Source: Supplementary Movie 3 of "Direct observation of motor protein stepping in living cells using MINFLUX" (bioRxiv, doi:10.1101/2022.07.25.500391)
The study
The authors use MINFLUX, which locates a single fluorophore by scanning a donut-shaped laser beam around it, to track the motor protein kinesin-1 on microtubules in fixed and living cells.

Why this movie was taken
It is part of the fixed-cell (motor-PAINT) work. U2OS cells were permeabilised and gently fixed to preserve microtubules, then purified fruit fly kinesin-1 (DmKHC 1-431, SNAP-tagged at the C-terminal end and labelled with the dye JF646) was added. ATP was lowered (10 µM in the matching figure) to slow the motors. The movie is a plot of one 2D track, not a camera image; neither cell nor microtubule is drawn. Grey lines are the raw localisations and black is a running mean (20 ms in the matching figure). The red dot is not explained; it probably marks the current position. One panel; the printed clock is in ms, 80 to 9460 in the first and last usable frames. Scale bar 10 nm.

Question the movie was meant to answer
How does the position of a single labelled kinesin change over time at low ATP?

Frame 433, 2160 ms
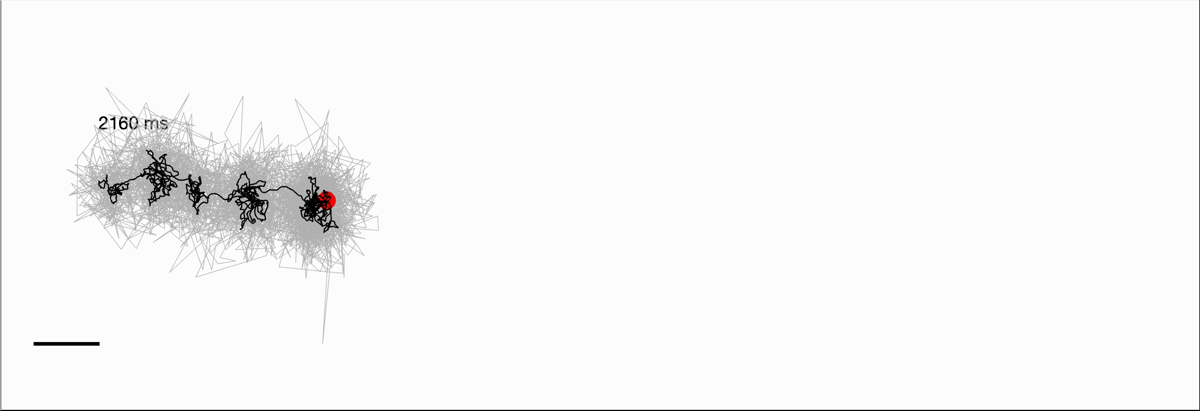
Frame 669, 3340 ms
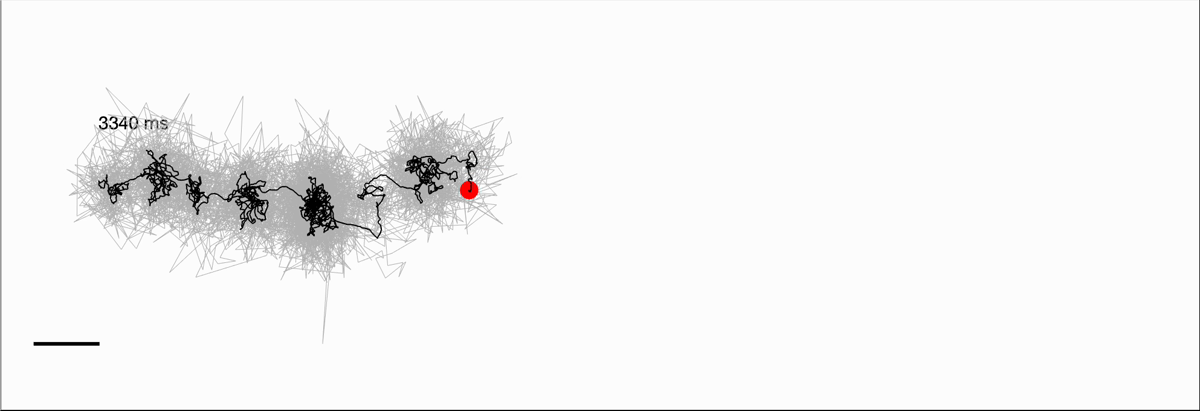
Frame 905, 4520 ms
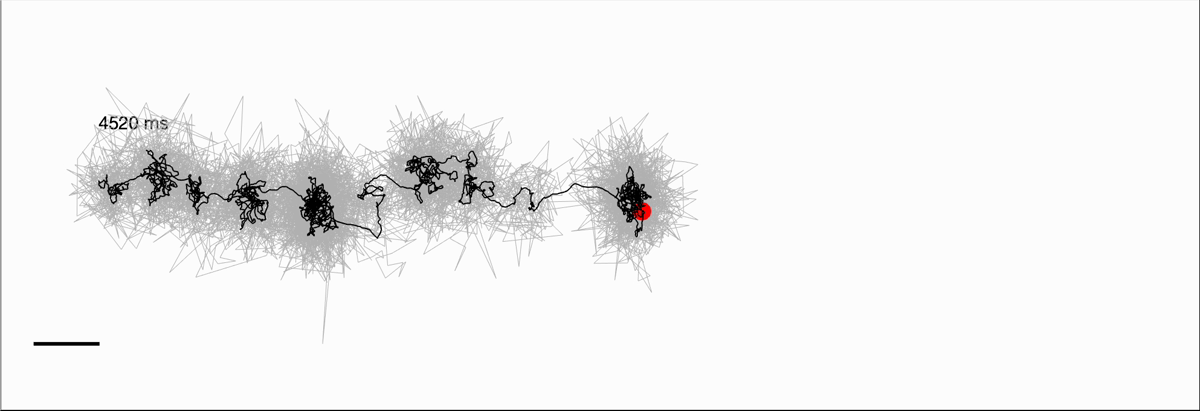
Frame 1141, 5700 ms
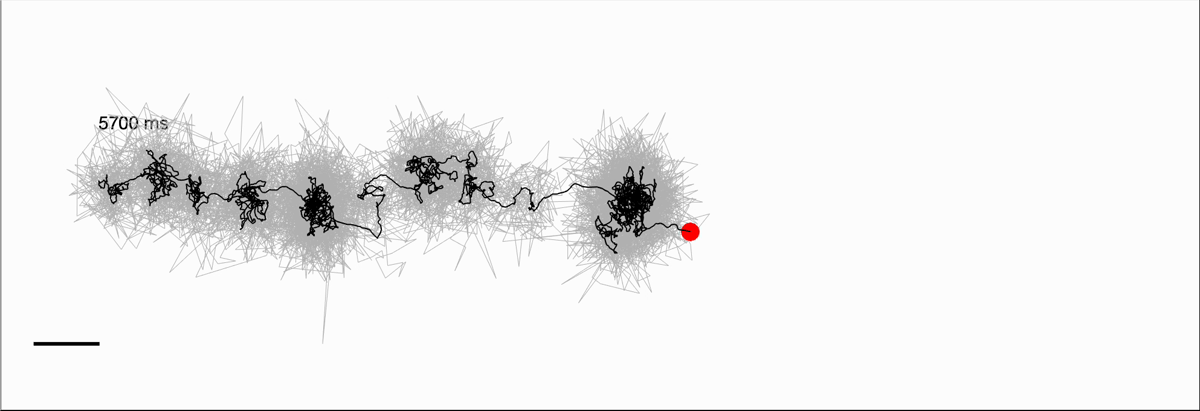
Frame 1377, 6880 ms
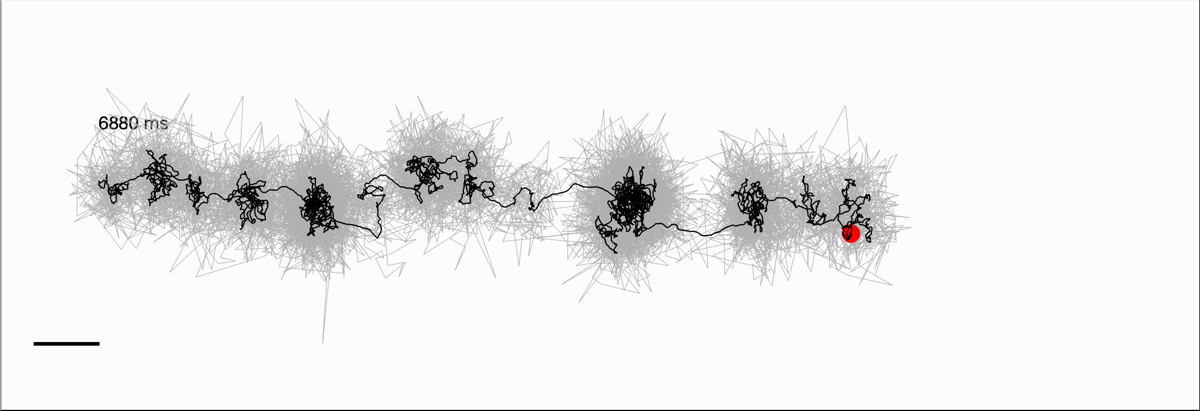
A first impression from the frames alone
Possible limping: long and short waits alternate, so dense clusters fall on every second tubulin site. Seen: using the notes' count (an unseen middle stop in each double-length advance), the approximate waits from site 5 to site 19 are 1.16, 0.12, 0.54, 0.28, 0.1, <0.04, 2.0, <0.04, 0.54, 0.2, 0.64, 0.36, 0.96, <0.04 and at least 0.86 s. Every even site except site 8 is shorter than both its neighbours, and all three unseen stops fall on even sites. The odd-site clusters are spaced about 14-19 nm apart. Inference: one head position may be slow and the other fast. Even-site waits average about 0.15 s (roughly 53 nm/s if every step were like this), close to the low-ATP speeds quoted in note 12. Odd-site waits average about 0.85 s. One slow head could therefore explain both the low overall speed and why three missed stops looked too many. Established: truncated kinesin-1 dimers can limp, and so can dimers with one impaired head. Caution: sites 1-4 show the opposite order (about 0.18, 0.40, 0.22, 0.50 s), and the parity depends on the inferred stops. Over all 18 completed waits the odd-to-even ratio is about 3, which I estimate at p of about 0.015 (two-sided) for equal exponential means, before allowing for having looked for patterns.

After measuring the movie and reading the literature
Slow kinesin's alternating waits: probably chance, limp untested
In one of two slow kinesin tracks tested, waits on every second tubulin site are about three times longer, but the pattern depends on three barely visible stops and on the site count, so a limp (one slow head) is not established.

The tests that would decide this could not be run: head identity, unedited step fits to raw data, and many more low-ATP tracks. Those I could run are split, and the least favourable come first.

A kinesin dimer passes its two heads alternately, so a tail label moves 8 nm per step and successive waits belong to alternate heads. A slow head would make every second wait long, at least until a step is miscounted.

The best-scoring lattice fit places 20 sites, not 19, and then odd and even waits are equal (0.47 and 0.44 s, p 0.90). Counting the three double advances as single moves also removes the effect (ratio 0.99). The first eight sites show no reliable difference (p 0.49), and the first four run the opposite way. Sideways position and step size do not follow parity.

In favour, the extra site in the 20-site fit is only 2.5 nm from its neighbour, more like drift than a step (inference), and the authors' own fit has 19 sites. On that count 9 odd waits average 3.3 times the 9 even ones, p about 0.02, or 0.02-0.04 after allowing for choice of stretch. Raw points at intermediate positions make the brief stops plausible. The authors sometimes corrected steps by hand, so their count is not fully independent.

Movie 4, also low ATP, has a zigzag that marks parity. With 21 sites, odd waits are 2.8 times longer (19 waits, p 0.017), but with the better-scoring 22 sites p is 0.09-0.10. Waits by zigzag side give p 0.087 or 0.40, and the later half shows no difference. The 11 waits in Fig. 1H at saturating ATP show none. Movie 2 cannot decide. So no opened movie repeats the pattern clearly.

I judge chance ordering most likely (63%), a real limp next (20%), then miscounted sites (11%). Seen: the waits and their order in one track. Untested: that parity equals head identity, that one head is slow, and any cause. The claim covers this one molecule only.

The preprint plots this track (Fig. 1K,L) but, in the figures and passages read, discusses no alternation; Fig. S3 contains no low-ATP waits. The nearest opened paper, PMC6788457, shows limping in a heterodimeric kinesin-2 and says it had not been resolved for unperturbed full-length wild-type kinesin-1. An unloaded limp in a truncated homodimer would be a modest extension, which this track does not establish.

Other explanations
1. True limp, one head or stalk state slow: about 20%. Against: Movie 4's best-scoring count (22 sites, score -325.6 against -333.3 for 21) gives odd 0.141 and even 0.061 s, p 0.09-0.10; assigning waits by zigzag side on that count gives 0.100 against 0.071 s, p 0.40. On the 21-site count the zigzag part alone (12 complete waits) gives 0.128 against 0.070 s, p 0.087, with the difference confined to its first half (sites 9-14, p 0.20; sites 15-20, p 0.80). For: the 21-site count, which agrees with the authors' circles in the marked stretch and keeps the zigzag alternating without a break, gives 0.161 against 0.058 s over 19 waits, p 0.017 on means and 0.03 on logs; without one 0.58 s wait p is 0.04-0.07.

2. Miscounted sites create the parity: about 11%. For: a 20-site count or removal of the brief stops erases it, and the Methods say found steps were corrected by hand when the algorithm failed. Against: raw points lie at the middle positions.

3. Obstacles, stalls or a 16 nm lattice feature: about 5%. The preprint suggests road blocks; none is visible and no second motor retraces this path. Not testable here.

4. Drift or display artefact producing the waits: about 1%. My fit and the published trace agree.

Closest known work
PMC6788457 (opened by keyword) is nearest: limping in a heterodimeric kinesin-2 at limiting ATP, both heads tracked by colour. It states that kinesin-1 limping could be enforced under load but had not been resolved for full-length wild-type motors in unperturbed stepping. Same: waits that differ by head at low ATP. Differs: another kinesin, two different heads, heads identified. Left as new, if it held: an unloaded limp in a truncated homodimer on cellular microtubules.
PMC4453223 (opened by keyword): cites Asbury 2003 (asymmetric hand-over-hand, truncated Drosophila plasmid) and Fehr 2009 (origin of limping). Those papers were not found in the open search; that truncated Drosophila kinesin limps under load is background knowledge, so this may be an ordinary case.
PMC11136979 (opened by keyword): MINFLUX of truncated kinesin-1 in fixed neurites, label-dependent substep asymmetries; no odd/even wait test in the passages returned.
PMC12005725 (opened by keyword): head gating and an E236A/wild-type heterodimer; no limping passage returned.
PMC11009101: abstract seen in search only.

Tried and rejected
Zigzag as parity marker in Movie 3: absent. Alternating step size: odd-start 6.8-8.6, even-start 5.8-10.2 nm. Zigzag side as predictor of waits in Movie 4: p 0.087 (21 sites) and 0.40 (22 sites). Movie 2 lattice fit: lag-1 near -0.2, -0.6 and 0 in three stretches, against simulated no-limp -0.07 +/- 0.10, threefold -0.19 +/- 0.12 and sixfold -0.37 +/- 0.10; odd/even ratios changed direction with assumed spacing in the first stretch, so not used. Fisher combination of Movies 3 and 4 gives p 0.003-0.012, but both inputs assume 19 sites in Movie 3, so I no longer lean on it. Could not be run: head identity, raw localisation fits, other low-ATP tracks, repeated motors on this microtubule.

